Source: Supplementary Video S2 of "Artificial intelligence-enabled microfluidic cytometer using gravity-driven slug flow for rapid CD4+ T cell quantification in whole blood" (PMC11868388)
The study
The authors build a pump-free chip in which a slug of diluted blood moves under gravity, film it with a microscope camera, and use a trained object-detection neural network (YOLOv5) to look for CD4+ T cells labelled with antibody-coated beads.

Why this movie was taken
It belongs to the tests on fingerprick blood from healthy human donors. Whole blood was incubated for 5 min with anti-CD4 antibody-coated microbeads, without washing, then diluted 10×; 20 µL was loaded. The view is a magnified, single-panel brightfield image of the channel's constriction region (30 µm high, 1 mm wide, 4 mm long), with the chip held vertically. There is no fluorescent marker. Red boxes with small text are overlaid by the detection model around objects it scores as bead-labelled cells. A '1×' label is printed at top right; its meaning is not stated (possibly playback speed). No clock or scale bar is visible; the paper gives 15 frames per s for its video processing.

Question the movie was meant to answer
What does the bead-labelled blood look like as it flows, and which objects, if any, does the model mark in each frame?

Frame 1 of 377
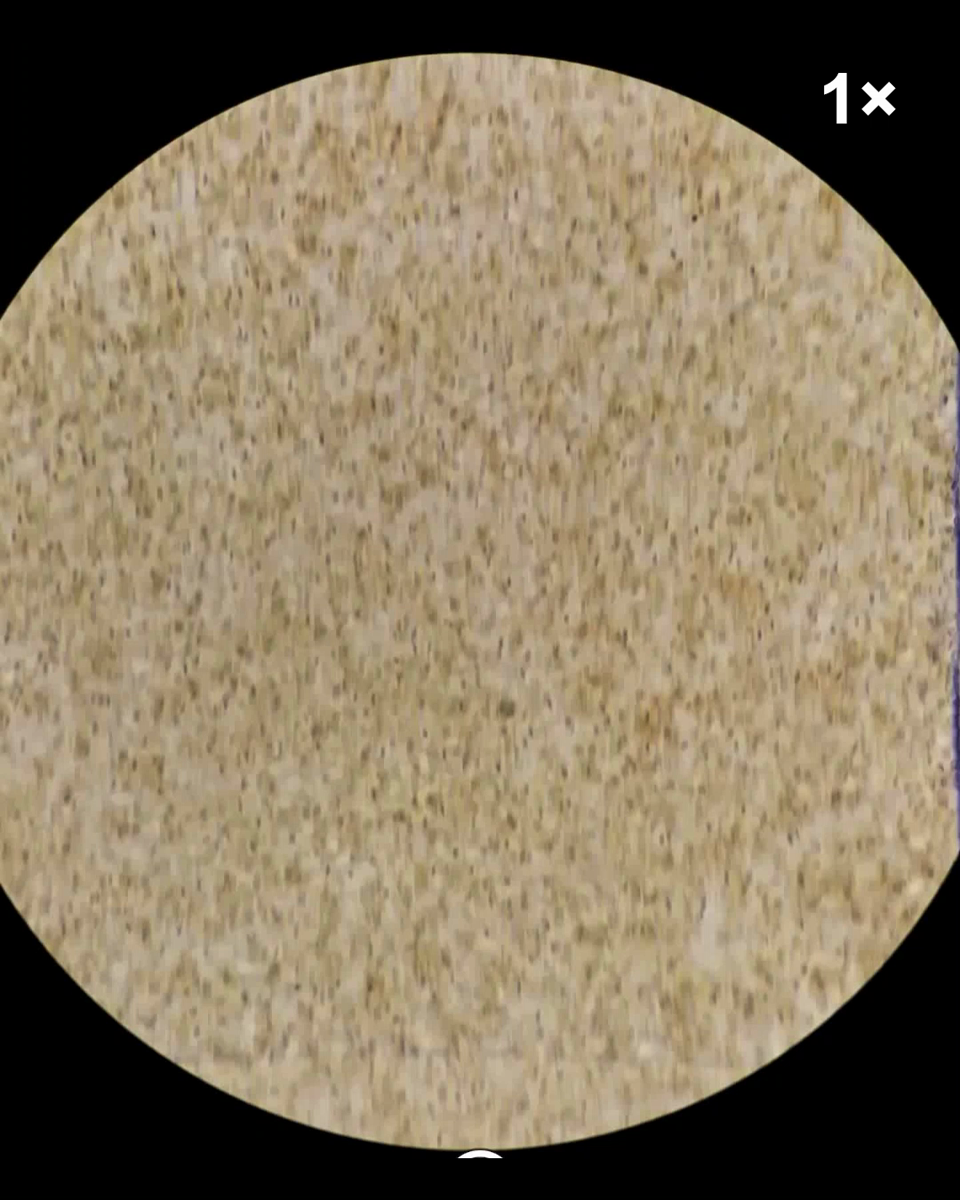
Diluted human blood is running through a shallow channel, and the question is whether rare helper T cells can be picked out of the red cells around them. Red cells dominate: at normal counts, a tenfold dilution leaves about half a million per microlitre, against perhaps 50 to 150 CD4+ T cells, so a 30 µm deep field of about a millimetre across would hold thousands of red cells and only a few targets. Haemoglobin absorption and refraction at the cell edges give the contrast. An unlabelled lymphocyte, nearly colourless and close to a red cell in size, would be hard to see here. The antibody-coated beads bind CD4 on the T-cell surface and give those cells a bulkier, darker outline; monocytes carry less CD4 and could bind some too. Because nothing was washed away, free beads should also be present.

Here the suspension already fills the constriction up to the side wall. The red cells are crowded and overlapping through the depth, and they are drawn into short streaks along the channel, consistent with movement during the exposure. No object is boxed. One larger, darker body near the centre stands out; it could be a bead, a bead-bearing cell or a small clump, and this frame cannot decide which.

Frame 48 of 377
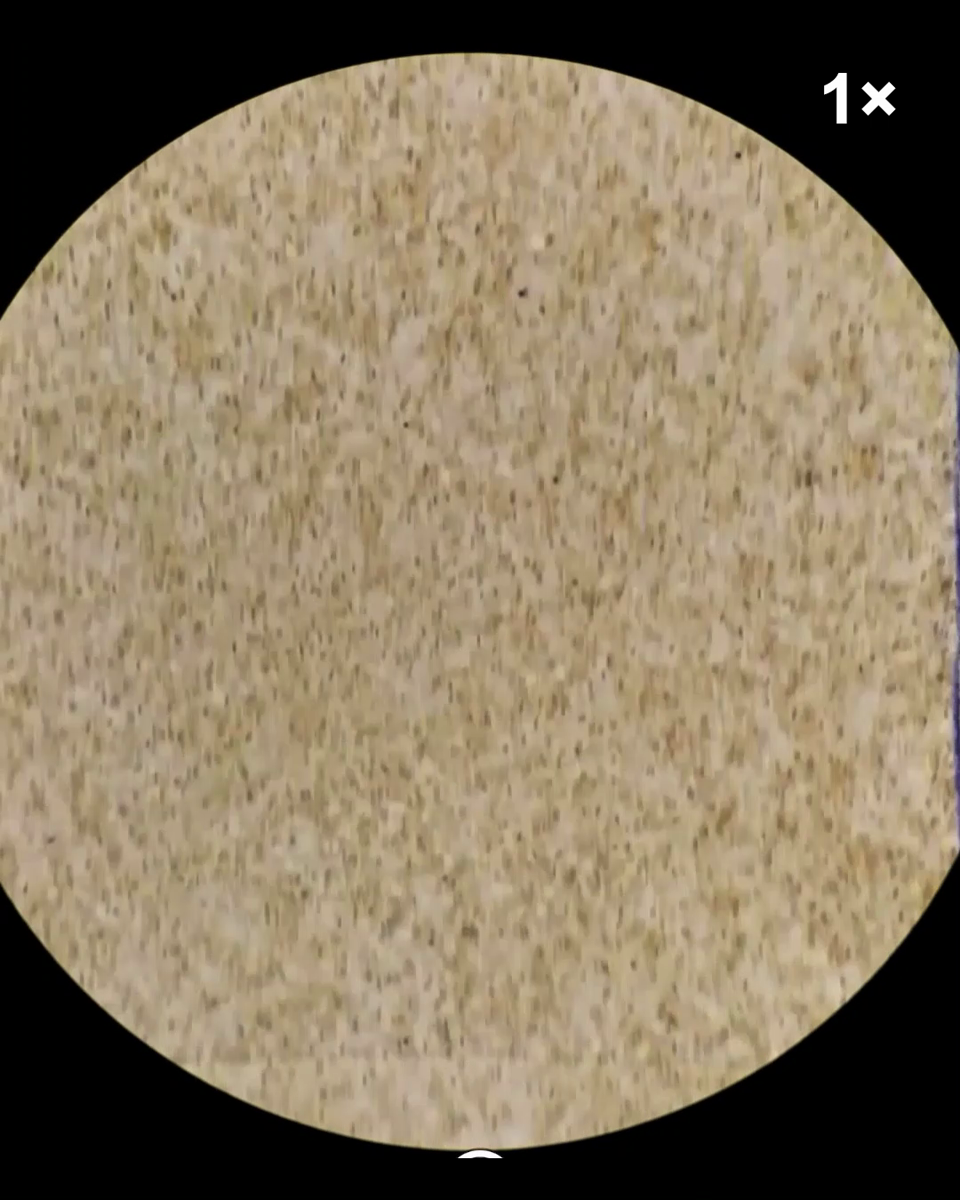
The flow carries five separate candidate target cells through the constriction during this interval, each boxed by the model, among thousands of red cells. Two run in neighbouring lanes near the side opposite the visible wall, two pass nearer mid-channel and one runs toward that wall. In a shallow channel flow is laminar and cells keep their lanes: each body moves on in nearly even steps with little sideways drift, so these are almost certainly five different objects. The two nearer mid-channel travel about 1.5 times as fast as the others and are streaked or smudged; one of them loses its box for one image. The dark body of the first frame left quickly, unboxed.

The two on the far side and the one toward the wall are larger and darker than the red cells, with two or three lobes (scores mostly 0.75 to 0.84). That fits several beads held by CD4 antibody on one T cell, but a bead clump or a monocyte could look similar, so the box alone does not prove identity. A compact speck, probably a single bead, is boxed once (0.54), and a box against the wall (0.58) encloses no clear body, so low scores deserve less trust.

In the current frame nothing is boxed. A few small, compact dark specks remain, probably free or single beads left by the no-wash preparation. Red-cell crowding is unchanged, suggesting a steady supply of suspension.

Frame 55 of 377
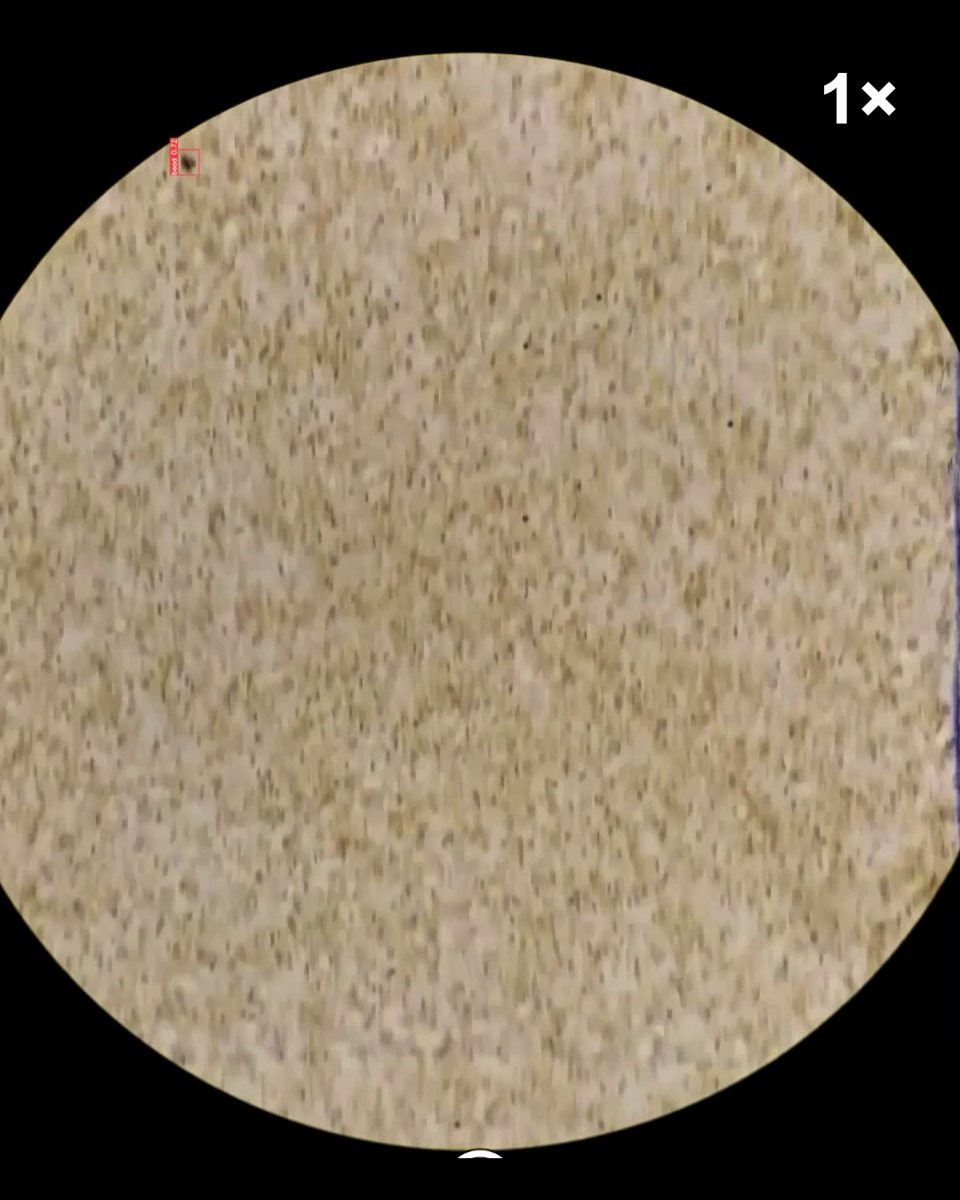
The flow brings in another candidate CD4+ cell. It has just entered at the upstream edge, near the side opposite the visible wall, and is boxed with a score of about 0.72. It is broader and darker than the red cells, as expected for a lymphocyte carrying beads, though a bead clump or monocyte remains possible.

Four compact specks, probably free or single beads, travel with the blood and stay unboxed, so darkness alone does not trigger the model. Two of them cross about a fifth to a quarter of the field over the interval, with almost no sideways drift, which supports the earlier view that particles keep their lanes. Two specks in nearly the same lane move at clearly different speeds. Their depths probably differ: in pressure- or gravity-driven flow, fluid at mid-depth outruns fluid near the floor and roof. The red cells remain evenly crowded, so the supply continues.

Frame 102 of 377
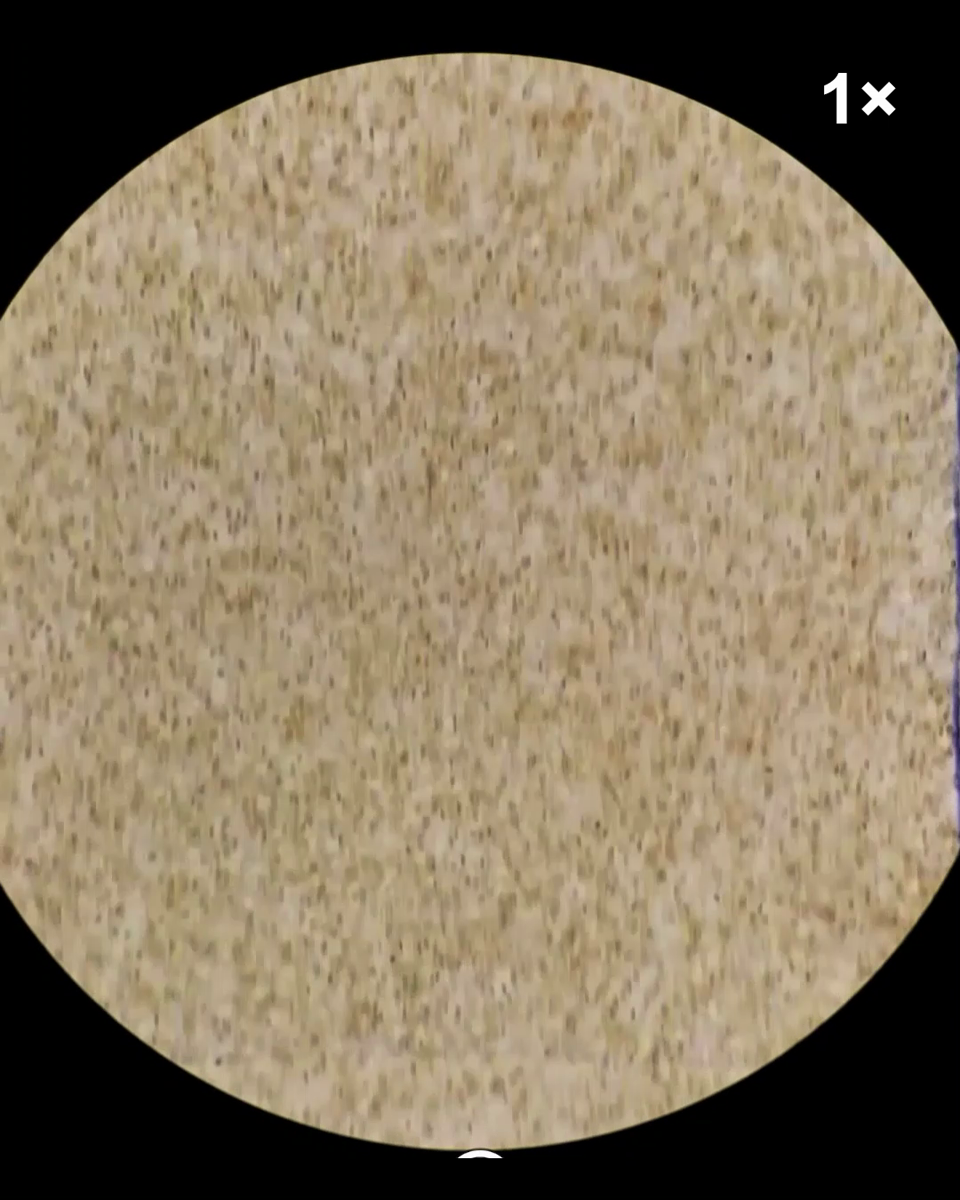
The flow delivers candidate CD4+ cells unevenly: eight are boxed in this interval, with up to three in view together, then the view empties. The earlier candidate is followed in its lane from entry to well downstream. While it crosses, one is boxed once at the edge of view opposite the visible wall, and two faster ones enter nearer mid-channel. After a short gap come one that loses its box at mid-field and regains it downstream, a faint one toward the visible wall, and two more in nearly the same lane. Such gaps and groups are what random arrival of rare, well-separated cells would produce, so they need not mean clumping or a change in flow. Of the last two, the later one moves about 1.3 times as fast as the lobed one ahead of it, probably because it rides nearer mid-depth.

Two other bulky dark bodies, one near the wall and one beside the last pair, go unboxed. They could be missed bead-bearing cells, bead clumps or aggregated blood cells, so a missing box is no more proof of identity than a box.

The current view has no candidate. The red cells remain crowded and streaked along the channel, showing that blood is still flowing with no obvious jam.

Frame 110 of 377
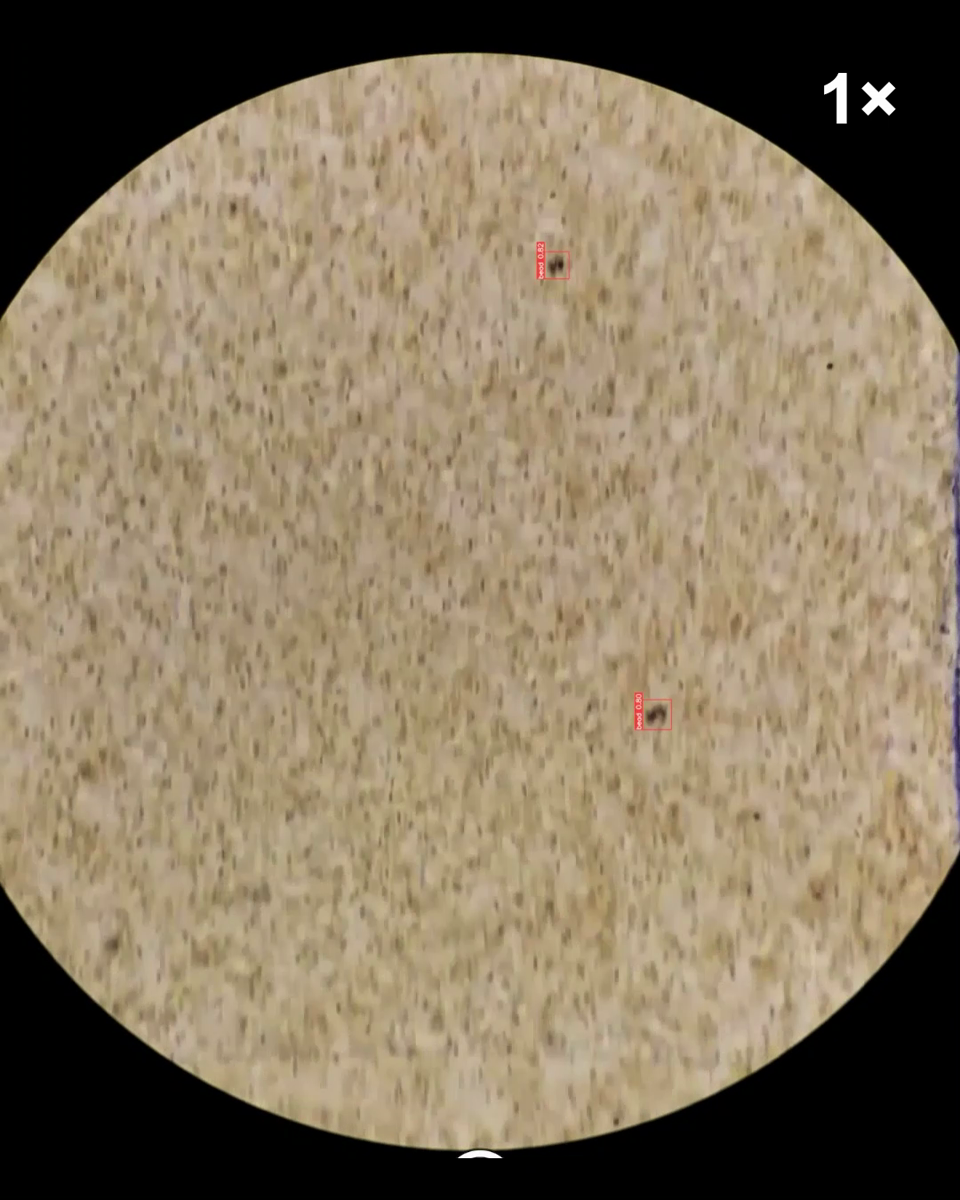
The flow carries three model-marked candidates, and one can be followed from entry to mid-field. This body is boxed at each sighting (scores 0.80 to 0.82), and its dark lobes stay together while their arrangement changes. Beads held on one CD4+ cell and tumbling in shear would look like this, but so would a bead clump, and the overlay reads only "bead". A second lobed candidate has just entered upstream in another lane. A third, near the side opposite the visible wall, is boxed once and then travels on unboxed, so the model can lose the same object between views.

Two compact specks, probably free or single beads, lag behind. The tracked candidate covers about twice the distance of one and more than four times that of the other, which lies nearer the visible wall. In a channel this shallow, the slowest speck is probably within a few micrometres of the floor or roof, while the bulkier candidate rides in faster fluid nearer mid-depth.

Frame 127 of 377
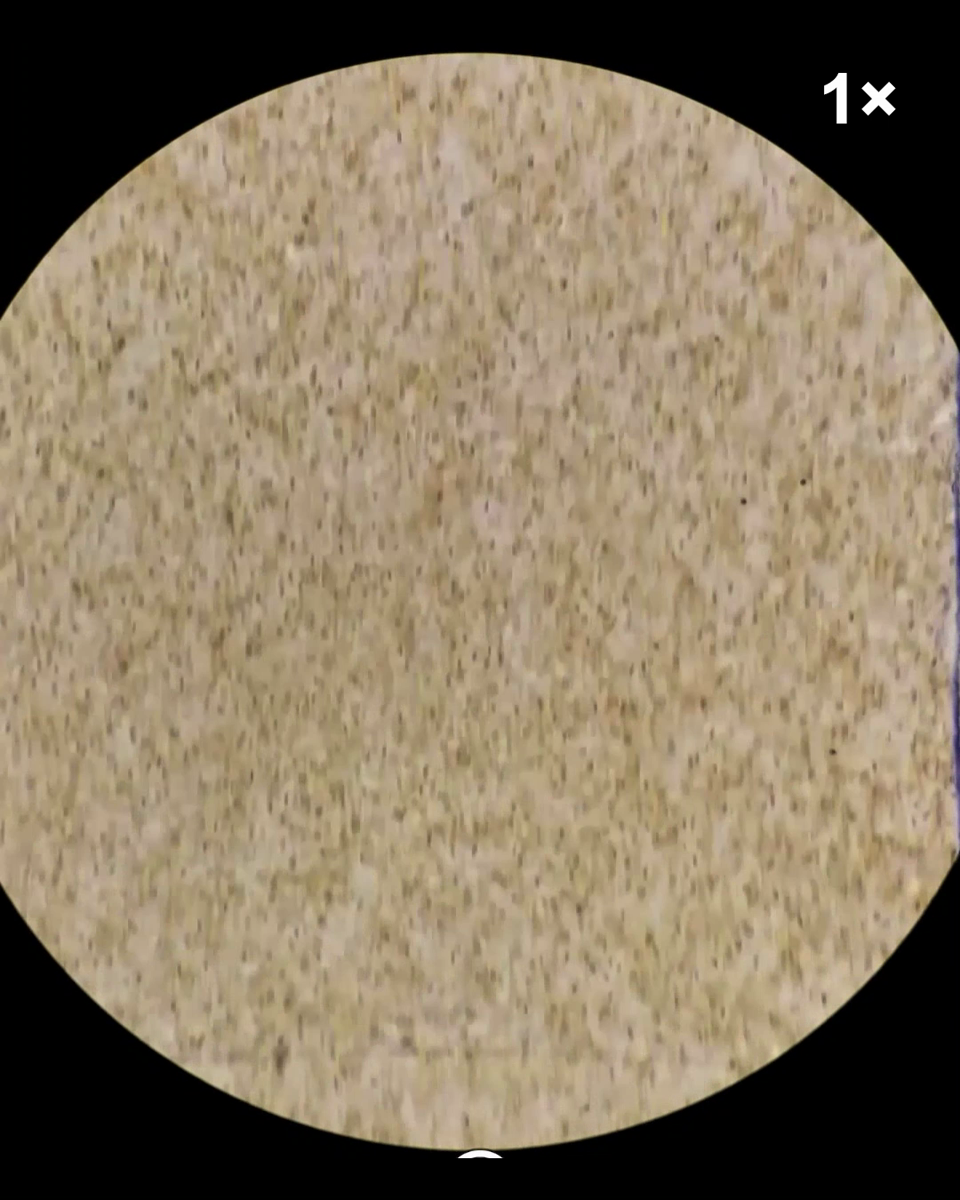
The flow clears the lobed candidates and then brings only beads and blood, the kind of gap expected when rare targets arrive at random. The candidate that had just entered is boxed in every new image until it nears the downstream edge (0.76 to 0.82), keeping its lane and staying a compact dark cluster, consistent with beads firmly held on one cell. The candidate farther downstream is boxed once more and leaves. A low-score box (about 0.5) appears once against the wall, where the object is hard to separate from the edge, so it may be a false call.

Two specks, probably single beads, enter in neighbouring lanes, and the faster overtakes the slower at a steady speed ratio of about 1.3, most simply explained by different depths. The slow speck near the wall is still in view; the candidate outran it about fourfold. A smudged dark body on the opposite side, probably one object seen three times, passes unboxed at about 1.7 times the candidate's speed, so the model can miss bulky bodies in the fast, blurred layer. The red cells stay crowded and streaked, with no sign of slowing or a jam.

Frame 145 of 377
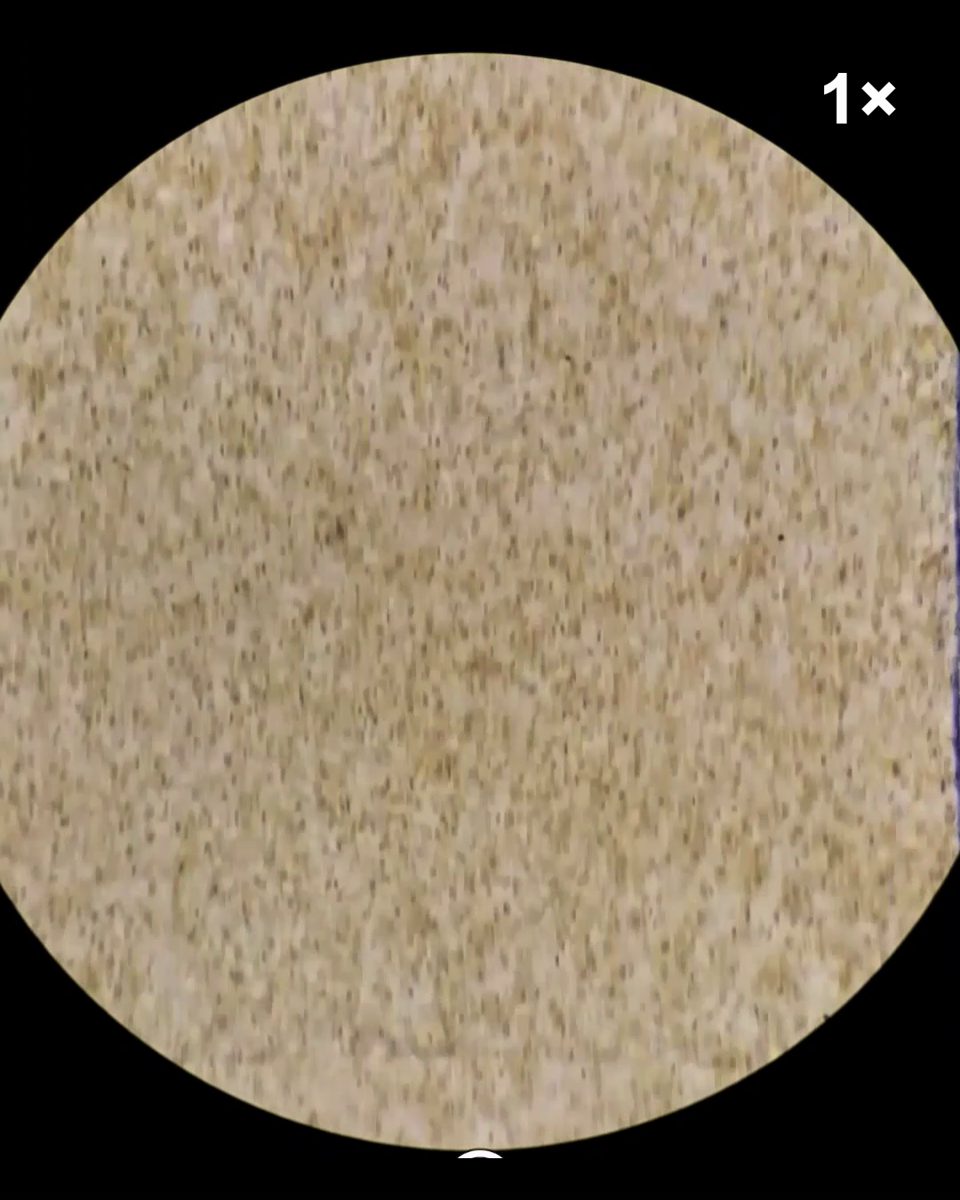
The flow carries mostly blood and compact, probably single, beads, and the long gap in candidates ends only near the close of the interval. One body is then boxed once, just before it leaves past the downstream edge toward the visible wall (0.61). It is pale and smudged, so it could be an out-of-focus bead-bearing cell or an aggregate. About a dozen new images without a box are still compatible with random arrival of rare cells.

The two neighbouring beads travel downstream with the faster one pulling farther ahead, at about the same 1.3-fold speed ratio. The faster bead has left, and the slower is nearing the downstream edge. A persistent ratio suggests that each bead holds its own depth in laminar flow, rather than sticking to a surface or sinking noticeably. Both shift slightly toward the wall along their paths; other bodies have shifted the same way, so the channel probably lies a little oblique in the view.

Another bead has entered upstream and reached mid-field, still compact and unboxed. Smudged dark bodies also pass unboxed, including one now beyond mid-channel from the wall. The beads' continued steady advance and evenly crowded red cells show no stoppage.

